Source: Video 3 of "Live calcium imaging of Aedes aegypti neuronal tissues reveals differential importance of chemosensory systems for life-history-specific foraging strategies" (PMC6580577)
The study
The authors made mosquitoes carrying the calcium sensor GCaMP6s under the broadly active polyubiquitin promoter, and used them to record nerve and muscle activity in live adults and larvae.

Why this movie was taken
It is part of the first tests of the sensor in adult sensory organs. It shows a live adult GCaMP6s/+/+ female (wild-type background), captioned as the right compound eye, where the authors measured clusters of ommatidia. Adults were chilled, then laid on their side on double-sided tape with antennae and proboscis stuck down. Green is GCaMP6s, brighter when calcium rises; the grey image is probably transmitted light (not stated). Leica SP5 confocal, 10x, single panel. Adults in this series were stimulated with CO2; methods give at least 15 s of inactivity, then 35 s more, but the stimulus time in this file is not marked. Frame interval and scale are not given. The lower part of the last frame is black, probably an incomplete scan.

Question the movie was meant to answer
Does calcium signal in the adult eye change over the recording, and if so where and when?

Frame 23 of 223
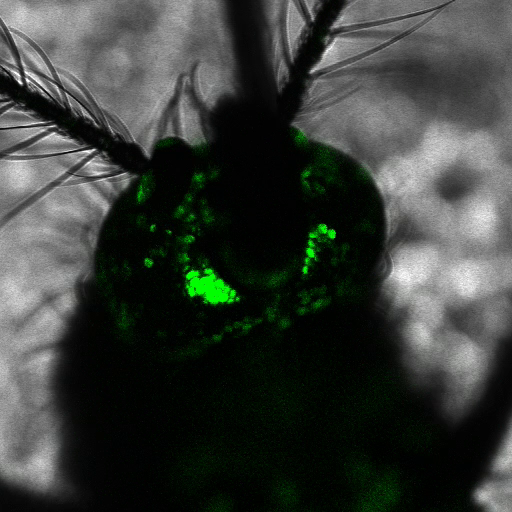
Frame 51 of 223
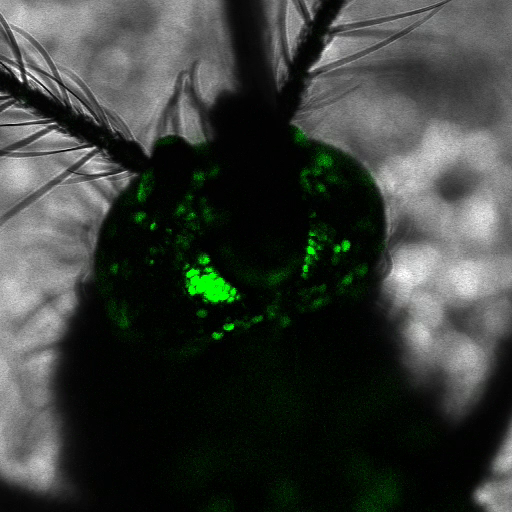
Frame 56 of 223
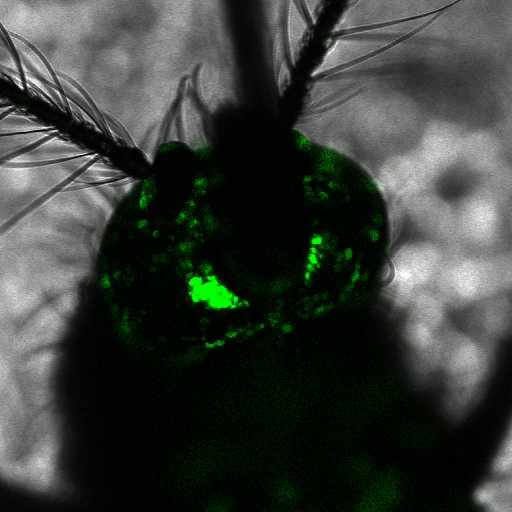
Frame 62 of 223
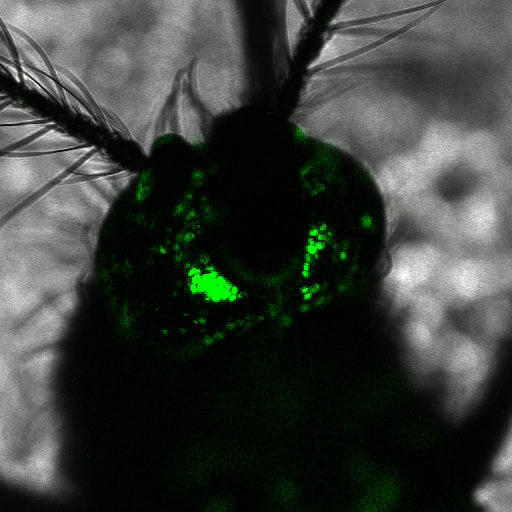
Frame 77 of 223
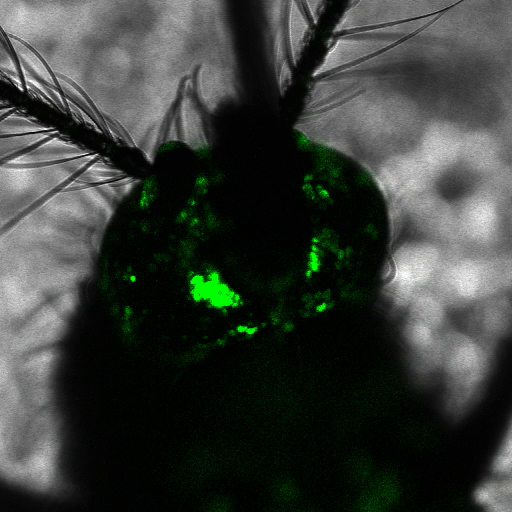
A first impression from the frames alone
Ommatidia flash singly, repeatedly and out of step with their neighbours, without a marked stimulus. Seen: after the early shared rise, single units or small groups brighten several-fold and fade while adjacent units hold steady or change the other way, right to the end. Many flashes occur with the head nearly still. Established: photoreceptors answer light quickly, and neighbours under steady scanning would be expected to share timing. Inference: autonomous calcium transients in support, pigment or photoreceptor cells of single ommatidia, possibly driven by metabolic stress, recovery from chilling or laser exposure. The background does not predict such mosaic activity.

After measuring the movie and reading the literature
Mosquito eye facets flash calcium out of step
In one live mosquito's eyes, 90 of 102 measured spots, each about one eye facet across, lit up with calcium sensor and faded on their own schedules, mostly independently of neighbours and of head movement.

Which cells flash, and why, cannot be tested with these files: there is no cell marker, no calcium-insensitive reference, no light or laser control, and one eye movie. What follows is about one animal.

Each ommatidium contains photoreceptors wrapped by pigment cells and capped by lens-forming cone cells. The sensor here is driven broadly, so any of these could glow.

The first reader's observation holds. After the shared opening rise, 90 of 102 units outside the saturated cluster flash, 78 of them at least three times, 455 flashes in all. Each is about one facet across, peaks at a median four times above baseline, rises in about two frames and falls in about four. In units with enough flashes, 62 of 68 recur more evenly than the typical random sequence. Neighbours 10-50 px apart are nearly uncorrelated, although the same pairs were correlated at 0.35-0.44 in the opening burst. Independence is not complete: the closest units share timing (57 coincidences against 35.5), and there is a small eye-wide excess.

Movement is a poor explanation. Onsets show no excess around 13 head dips, and a static image moved by half the measured steps triggers 1 of 102 units. Forty sites each on thorax and antennal base give no events at the same threshold. The labium was less clean, with events at 6 of 40 sites, and movement of the retina inside the head was not measured.

Support cells are my best guess, at about 50%. The steady bright cluster fits a fluorescent pseudopupil, where photoreceptors show through aligned facets, and blue light saturates GCaMP in fly photoreceptors within a fraction of a second. But I had excluded saturated pixels, so the flashing units are outside the cluster partly by selection, and flash number does not increase away from it. Photoreceptors disturbed by laser, cold or low oxygen remain possible. 'Autonomous' is an inference.

The paper half-reports this: signals in clusters of ommatidia were 'highly stochastic across 4 replicates', presumed to be optical responses, and the Figure S1C caption agrees. The S1C picture could not be displayed on two attempts. The passages read give no single-unit timing. The antenna movie also shows joints brightening at different times, a weak hint that non-visual cells do this too.

Confined calcium spikes are known in fly larval tissues, and calcium waves in developing fly eye lattice cells are cited in a check. Recurrent, mostly unsynchronised flashes of single adult facets were not found in nine searches. I call it a new case of a known kind, already noted in outline by its authors. Cell-specific GCaMP with a red reference would decide it.

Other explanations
1. Photoreceptor responses to the visual scene (the paper's suggestion). For: it is an eye; lighting is not described in the passages read. Against: near neighbours are out of step under repeated scanning; blue light should saturate photoreceptors. About 15%.
2. Photoreceptors desensitised or oscillating under laser light, cold recovery or low oxygen. For: constant laser drive, shared burst at the start, chilling on ice. Against: only the indirect optics argument; not tested. About 18%.
3. Optical twinkling from head, focus or retinal movement. For: jerks, lens optics, narrow section; retinal movement not measured; 6 of 40 labium sites had events. Against: asymmetric time course, no link to dips, static simulation 1 of 102 units, a large adjacent fall accompanies 51 of 404 flashes against 63 of 404 random times, so light is not passed between neighbours. About 10%.
4. Tissue between or beneath facets (haemocytes, glia, epidermis). For: PUb is broad and antennal joints also change. Against: fixed facet-sized spots. About 7%.

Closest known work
Nearest: PMC6580577 (source, opened, passages). Same movie; stochastic change by cluster, attributed to optical responses. Left as new: single-facet timing, recurrence and regularity, kinetics, and independence from head movement.
PMC5472182 (opened, passages): GCaMP6f in Drosophila photoreceptors in intact eyes; saturating light response, not spaced flashes.
PMC5317010 (opened, passages): spontaneous calcium spikes, waves and oscillations in Drosophila larval tissues, including confined spikes in vivo; same kind of behaviour, not adult eye.
PMC12167501 (opened, passages): cites Ready and Chang 2021 (not opened) for calcium waves across developing Drosophila interommatidial cells; eye support cells, but propagating and coordinated.
PMC8553845 (opened, passages): fluorescent pseudopupil optics; bears on the bright cluster only.
PMC10664524 (opened, passages): insect eye support cells as glia, innexin enrichment; gene expression only.
PMC6312409 (abstract only): periodic calcium waves in adult mouse cochlear supporting cells; analogous, wave-like, vertebrate.
PMC3152566 (abstract only): Aedes rhodopsins; no calcium.

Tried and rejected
First registration window missed one eye; redone in a check. Spreading waves: lagged neighbour correlation peaks at zero lag, but averaging both directions of each pair makes this a weak test. Locking to head jerks: absent by peak time and by onset around 13 dips; a cruder phase histogram was uneven. Run-down: flash rate does not fall. Reset by the early burst: 70 of 102 units took part, next flash after a median 47 frames (10-90%: 20-81), too broad to show reset. Off-axis gradient as evidence for support cells: not found, so probability lowered from 60% to 50%. Mouthpart movie as control: spoilt by movement. Labium control: not clean, 6 of 40 sites. A first report said ten searches; it was nine.

